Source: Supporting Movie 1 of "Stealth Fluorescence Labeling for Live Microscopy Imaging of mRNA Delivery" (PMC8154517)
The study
The authors make mRNA in which some or all cytosines are replaced by tCO, a small fluorescent cytosine analogue. They test whether enzymes and ribosomes accept it, and whether the labelled mRNA can be followed and translated in living human cells.

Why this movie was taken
It is a live confocal time lapse of mRNA delivery by chemical transfection (lipofection, Lipofectamine). The mRNA has 75% tCO labelling and encodes the histone fusion H2B:GFP. Red: tCO signal from the mRNA (excited at 405 nm). Orange: overexpressed mRFP-Rab5, an early endosome marker. Green: H2B:GFP, the protein encoded by the mRNA. Single merged panel. The caption says Huh7 cells; the related figure legend is headed SH-SY5Y, so the cell line is slightly uncertain. The film covers 55 h in 56 frames, so about 1 h per frame (inferred). No clock or scale bar is visible in the frames checked.

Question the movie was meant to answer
Where is the labelled mRNA over time relative to early endosomes, and is its encoded protein detected, and if so when and where?

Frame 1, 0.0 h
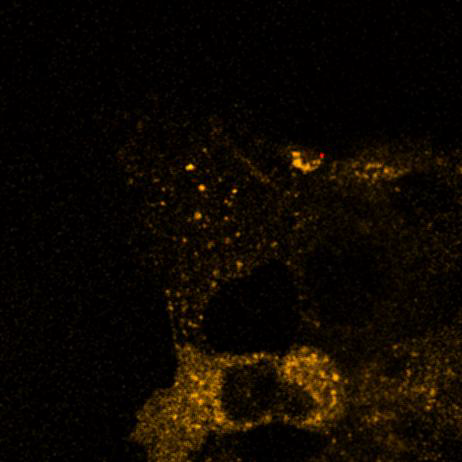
These human cells are at the start of an mRNA delivery experiment, with their early endosomes visible and almost no cargo yet in view. Lipofectamine packs the tCO-labelled mRNA into cationic lipid particles, which cells generally take up by endocytosis. Rab5, a small GTPase, cycles between a GDP-bound cytosolic pool and a GTP-bound form on early endosomes, where it drives fusion and sorting. Most cargo delivered this way is known to stay trapped and move on to lysosomes; only mRNA that reaches the cytosol can meet ribosomes. H2B:GFP made there should enter the nucleus and join chromatin, so nuclear GFP would report escape, translation and import together.

The cells express mRFP-Rab5 unevenly. One cell carries discrete endosomes scattered through its cytoplasm around a dark nucleus, whereas the cell below it has a strong diffuse signal as well as puncta, probably because overexpressed Rab5 exceeds what its membranes can hold. A single clear tCO spot lies beside a large Rab5-rich structure near the cell margin. It could be a lipoplex on the surface or just being internalised; one frame cannot tell which. The nuclei show no H2B:GFP, so no translation product is detectable yet.

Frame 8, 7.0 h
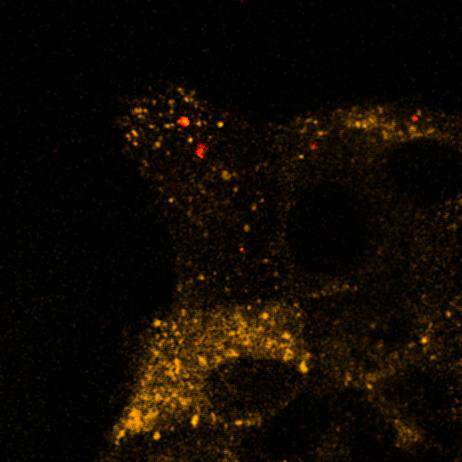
The cells are now taking up labelled mRNA, after a lag while lipoplexes arrive. For about two hours only one or two small tCO spots were present. At 3 h one large, Rab5-poor body sits at the group's exposed edge, where lipoplexes most easily reach free membrane, and from 4 h more gather there. By 7 h the upper cell holds two large tCO bodies deep among its Rab5 endosomes. One overlaps mRFP-Rab5, as a few did from 4 h, which fits early endosomal cargo; the other, irregular and mostly Rab5-poor, could be clustered lipoplexes or a compartment that has shed Rab5. Their size suggests many mRNAs packed together, not free transcripts, which would probably be too dilute to see.

The upper cell has narrowed, its endosomes crowd toward its outer end, and its nucleus no longer shows as a dark space, although the nucleus of the cell beside it stays sharp. Retraction with loss of the nuclear outline fits entry into mitosis, when the envelope breaks down, but the nucleus may only have left the section.

The strongly Rab5-expressing cell shows little tCO. No nucleus in view shows H2B:GFP, so uptake has preceded detectable translation.

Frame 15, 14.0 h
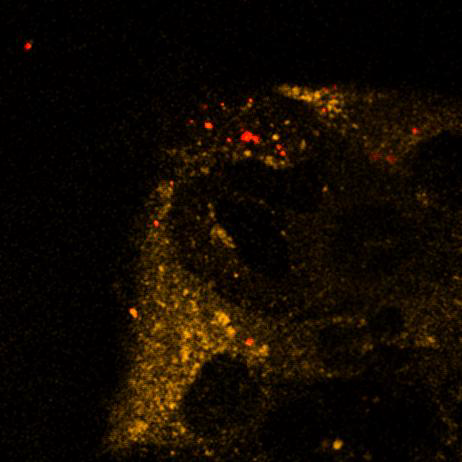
The upper cell has probably divided, and this explains most of the cargo change. After losing its nuclear outline it pulls in at 8 h and has almost left the section by 9 h, as a rounding cell would. Two lobes return at 10 h, and by 12 h they hold two small nuclei, each well under half the size of the original, which enlarge by 14 h. The neighbour's own nucleus stays in place throughout, so one nucleus has become two. Their Rab5 endosomes first lie in clusters on opposite outer sides of the pair, as expected if they follow the separated poles; in other human cells Rab5 endosomes gather at spindle poles as mitosis begins (PMC6163544). Chromosomes are unlabelled here, so mitosis itself is inferred, and whether the cytoplasm fully split is unclear.

Visible tCO drops at 8 h, stays low to 11 h, and by 12 h is back near its earlier peak, so cargo mostly left and re-entered the section and was not destroyed; fresh uptake may add to the further rise by 14 h. Large tCO bodies sit beside the upper nucleus, mostly not overlapping Rab5, and may be past the early endosome stage. The strongly Rab5-expressing cell has spread along the edge and now bears tCO spots, one overlapping Rab5 at its margin. No nucleus shows H2B:GFP, so abundant cargo still has no detectable product.

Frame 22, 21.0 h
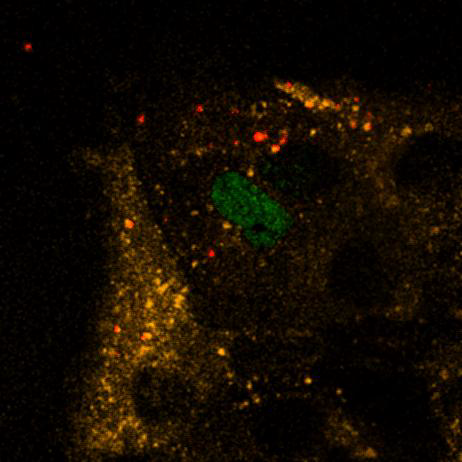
The cells have now crossed from carrying cargo to making protein. One of the two adjoining nuclei shows faint H2B:GFP by 18 h and brightens steadily to 21 h, so at least some labelled mRNA reached the cytosol and was translated, and the protein was imported. The dark gap inside is probably a nucleolus, as expected if H2B:GFP has joined chromatin. The steady rise fits continuing translation and accumulation of a long-lived histone; GFP folding and maturation add some delay after escape. The neighbouring nucleus is only just detectable at 21 h, so the two differ in timing, dose or focus.

The large tCO bodies above these nuclei persist while GFP rises, so the translated mRNA was probably a small, dispersed fraction too dilute to see. The strongly Rab5-expressing cell carries several tCO spots overlapping Rab5 yet has no nuclear GFP: uptake alone does not predict expression, and its cargo may still be trapped.

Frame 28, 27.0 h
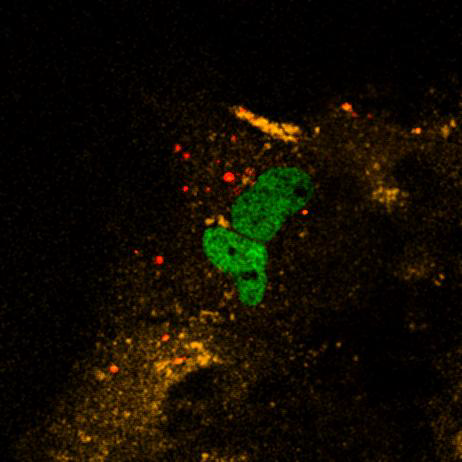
The second of the two adjoining nuclei is catching up: its H2B:GFP climbs from barely detectable at 21 h to about three quarters of its neighbour's mean level by 27 h, while the neighbour itself more than doubles. Continued translation and import would explain both rises, but the second nucleus also gains a sharp outline and a visible nucleolus, so movement into focus probably contributes. The nuclei now press together with no visible cell boundary between them; as probable sisters they could share one cytoplasm or belong to two touching cells. The first nucleus becomes pinched from 25 h, probably squeezed by its surroundings, since its chromatin shows no mitotic condensation.

Large, mostly Rab5-poor tCO bodies persist beside these nuclei, consistent with most visible cargo remaining untranslated. The strongly Rab5-expressing cell withdraws its tip from 25 h, carrying tCO spots along, and still makes no detectable H2B:GFP. A tCO spot overlying its nucleus at 23 to 24 h lies at the nuclear rim by 25 h, so it was probably a vesicle above or below the nucleus, not imported mRNA.

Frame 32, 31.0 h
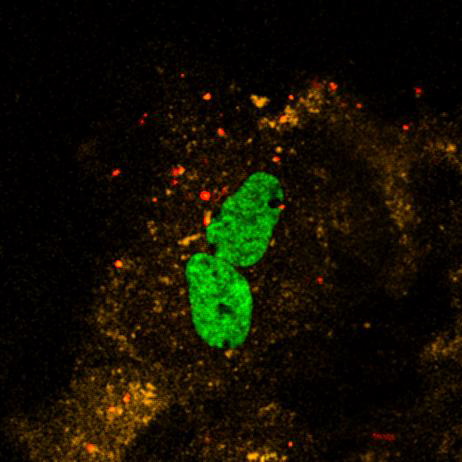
Translation is outpacing loss of H2B:GFP: both adjoining nuclei keep brightening to 31 h, and the first stays slightly ahead. Its pinch opens from 28 h and it is a smooth oval by 30 h. That reversibility supports temporary squeezing or folding rather than division or fragmentation, although tilt through the optical section could contribute. Mottled signal with dark nucleolar gaps fits H2B:GFP in interphase chromatin. The nuclei shift together while staying in contact, which fits sisters in one binucleate cell but does not exclude two adherent cells. Short elongated Rab5 structures now lie in the cleft between them, from 29 h, so early endosomes are starting to collect on the side where the nuclei meet.

Around them, the cytoplasm appears to spread outward, with Rab5 endosomes and tCO spots dispersing toward the free edge. The elongated Rab5-rich band there breaks into clumps by 30 h. Several outer spots overlap Rab5, suggesting continuing uptake, while the large body beside the upper nucleus stays mostly Rab5-poor. The strongly Rab5-expressing cell withdraws further, still carrying tCO but without detectable nuclear GFP, so cargo and expression remain uncoupled.

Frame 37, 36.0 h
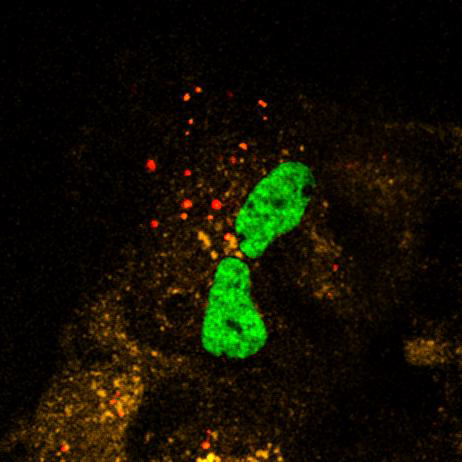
The two expressing nuclei keep gaining H2B:GFP, but more slowly: mean nuclear signal rises only another 12 to 19% between 31 and 36 h, less than half the earlier rate. Almost no chromatin is yet at the display limit, so the slowing is probably real, as expected if synthesis is falling toward balance with loss while mRNA decays. The nuclei are also being reshaped: the lower nucleus narrows towards its neighbour from 34 h and is pear-shaped by 36 h, when the upper one also tapers at their contact. Interphase chromatin texture and nucleoli persist, so this is probably cytoskeletal pulling or crowding, not division.

More Rab5 endosomes gather in the cleft between the nuclei, plainly so from 33 h, probably drawn along microtubules towards a shared organizing centre. This favours one binucleate cell without proving it. A Rab5-rimmed round compartment beside the lower nucleus, clearest at 34 h, may be an enlarged endosome, as Rab5 overexpression can produce; it holds no visible tCO.

Large, mostly Rab5-poor tCO bodies persist near the upper nucleus, while many edge spots and the Rab5 clumps there disappear, perhaps through movement out of focus. The strongly Rab5-expressing cell retains tCO without detectable nuclear GFP.

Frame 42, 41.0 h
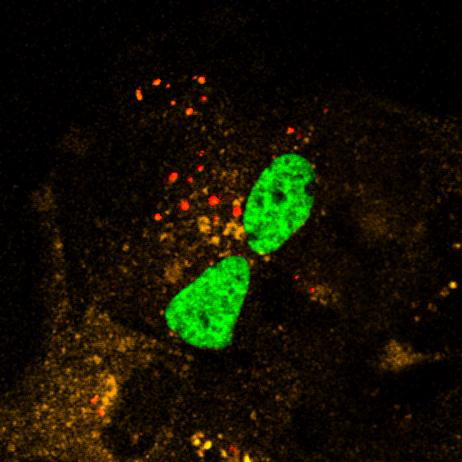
The expressing cell is approaching a steady level of product: both nuclei gain only about another tenth in H2B:GFP between 36 and 41 h and are almost flat from 40 h. The dimmer, unsaturated chromatin flattens too, so this is not just the display limit. A long-lived histone bound to chromatin would hold such a level as new synthesis fades. The nuclear deformation partly relaxes. The upper nucleus loses its taper and is oval by 40 to 41 h, while the lower one stays pear-shaped and swings its broad end toward the strongly Rab5-expressing cell, its narrow end staying near its neighbour. Rab5 endosomes become more abundant beside this hinge, consistent with a shared microtubule organizing centre holding both nuclei, though no marker here shows one.

Cargo is now sorted by position. Small tCO spots near the outer edge, regrouping hour by hour, often overlap Rab5, whereas the large bodies nearer the nuclei mostly do not. This fits recent uptake outside and later compartments inside, but recycling could also keep Rab5-positive cargo peripheral.

The strongly Rab5-expressing cell appears to raise a thin process from 37 h, which fades by 41 h. It still carries tCO without detectable nuclear GFP.

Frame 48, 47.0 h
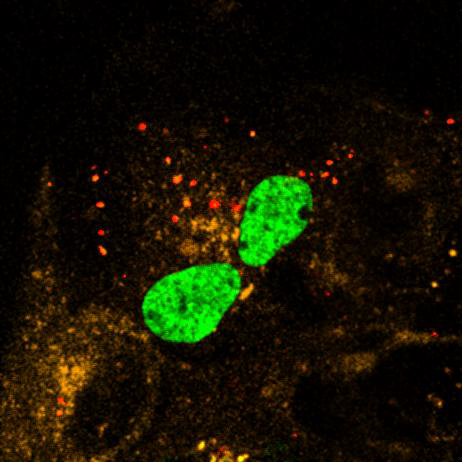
The expressing cell keeps its H2B:GFP store while still moving its contents: both nuclei hold strong interphase signal with only a few per cent further rise, so any continuing synthesis is probably balanced by loss. The lower nucleus swings round, pivoting on its end nearest its neighbour, and its taper softens to a blunt teardrop by 47 h. Beside that hinge the Rab5 cluster expands, most clearly from 45 h, so early endosomes keep collecting there. An elongated Rab5 structure appears across the hinge by 46 h, perhaps endosomes drawn together or tubulating.

The outer tCO spots bunch at 42 h, then string out along the cell's flank by 47 h. Many overlap Rab5, and their movement as a group suggests vesicles carried by a reshaping cell edge. More tCO spots gather beyond the upper nucleus from 46 h, while the large inner bodies persist.

The strongly Rab5-expressing cell's thin process is clear again at 44 to 46 h, so its earlier fading was probably loss of focus. Its nucleus remains negative. Very faint GFP patches appear below the expressing pair from about 43 h, later on both sides of a bright Rab5 clump, and could be another nucleus or nuclei at low expression. The clump itself also gives signal in the GFP channel, so autofluorescence there is possible.

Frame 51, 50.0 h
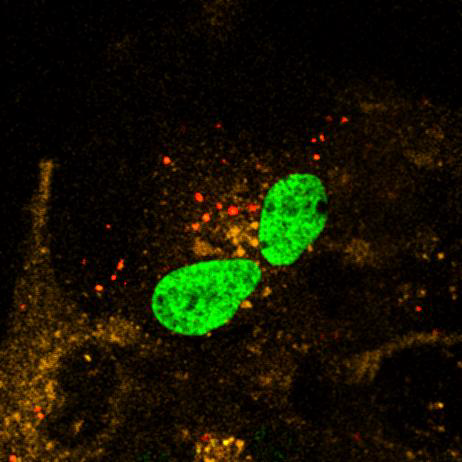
The expressing cell is drawing its cargo inward around a stable store of product. Both nuclei keep strong interphase H2B:GFP without a clear rise and shift together away from the strongly Rab5-expressing cell. The lower one keeps its taper toward its neighbour and lengthens slightly as it turns, so it is still being reshaped, probably by changing cytoskeletal load.

The Rab5 cluster travels with the nuclei, and tCO bodies from farther out close in on it, forming a tighter group by 50 h. Dynein-driven transport toward an organizing centre would explain this, though retraction of the cytoplasm could too. The innermost bodies remain mostly Rab5-poor. The elongated Rab5 structure at the hinge is compact by 48 h, and two bodies lie beside the lower nucleus by 50 h; it may have split, or another came into focus.

The flank's tCO spots regroup nearer the strongly Rab5-expressing cell, whose process sharpens while its nucleus stays negative. The faint GFP below the pair persists, making low expression in another nucleus more plausible but unproven.

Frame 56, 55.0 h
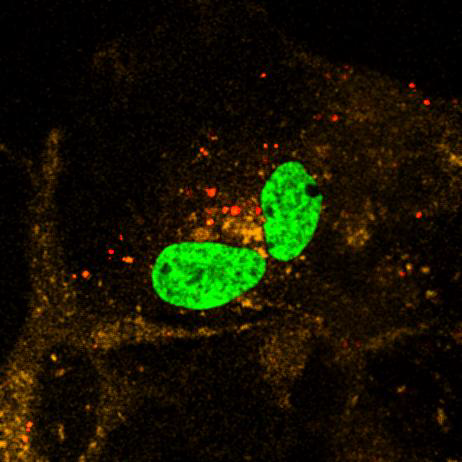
The expressing cell ends the film with protein and packaged mRNA still side by side. Both nuclei keep strong H2B:GFP in interphase chromatin, with at most a few per cent further rise. The lower one's taper softens and it turns to lie as a broad, nearly oval body by 54 h, while a dark gap at the upper nucleus's rim becomes rounder, either a nucleolus at the envelope or a local indentation.

Between them, Rab5 endosomes pack into a nearly continuous cluster by 53 to 55 h, probably held near an organizing centre. Large tCO bodies sit beside this cluster but mostly do not overlap it, so much visible cargo remains packaged, probably past the early endosome stage. Other tCO spots spread from 52 h beyond the upper nucleus, and some appear at the cell's outer margin from 53 h, through outward transport, fresh uptake or focus.

The strongly Rab5-expressing cell appears to extend a thin arm beneath the lower nucleus, still without nuclear GFP. The faint GFP below the pair and the Rab5 clump beside it dim together from 51 h and are essentially gone by 53 h. Joint loss suggests that this cell left the optical section, so whether it was a further expressing cell stays undecided.

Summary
The cells take up lipid-packed mRNA, and a fraction that reaches the cytosol can be translated into H2B:GFP, which enters nuclei and binds chromatin. One tCO spot was visible at 0 h; larger bodies gathered at the exposed edge from 3 to 4 h and lay among Rab5 endosomes by 7 h. The upper cell then probably divided: its nuclear outline vanished at 7 h, the cell and its cargo left the section at 8 to 11 h, and by 12 h two small nuclei with abundant tCO stood in its place. H2B:GFP was faint in one of these nuclei by 18 h, and in its sister by 21 h. Both brightened fast to about 31 h, more slowly to about 40 h, then rose only a few per cent. Unsaturated chromatin flattened too, so synthesis probably came near balance with loss. The nuclei stayed together, bending reversibly without mitotic condensation, while Rab5 endosomes collected between them from about 29 h. Packaged tCO persisted to 55 h. A strongly Rab5-expressing cell carried tCO but never showed detectable nuclear GFP.

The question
The movie answers this partly. Product detection is clear: H2B:GFP is absent at 17 h, appears by 18 h in one nucleus and about 21 h in its sister, and stays nuclear to 55 h. Labelled mRNA is seen as cytoplasmic and peripheral spots. Some overlap Rab5, mainly near the edge and in the strongly Rab5-expressing cell (21 and 31 h), while many large bodies near the nuclei do not (31 to 55 h). Overlap in one merged optical section does not prove shared compartments, and Rab5-poor does not mean cytosolic. Escape is inferred from the protein, not seen, and two sister nuclei are too few to give an expression rate.

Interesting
The strongly Rab5-expressing cell held tCO without detectable GFP. Excess Rab5 might hinder productive trafficking, or its dose or translation may be low. With lipid nanoparticles too, total uptake does not suffice to predict delivery (PMC8666849). I am confident of the mismatch, not its cause. Titrating Rab5, including wild-type and GDP-locked forms, while measuring tCO and GFP per cell would test this.

Large Rab5-poor tCO bodies persisted while GFP levelled off, suggesting that most visible cargo is a non-productive store, perhaps in late compartments. Confidence is moderate, because individual bodies were not tracked throughout and tCO need not mean intact mRNA. LAMP1 and galectin markers and full-length mRNA assays would help.

The only two clearly expressing nuclei arose together, some six to eight hours before GFP appeared. Shared inheritance of released mRNA, or one common cytoplasm after incomplete cytokinesis, would explain their similar final levels; a link between division and escape is only a guess from one event. Their staggered onset could reflect focus or unequal import. I am fairly confident of the division, less of the shared cytoplasm; a chromatin marker from the start, a membrane dye and z-stacks would decide.

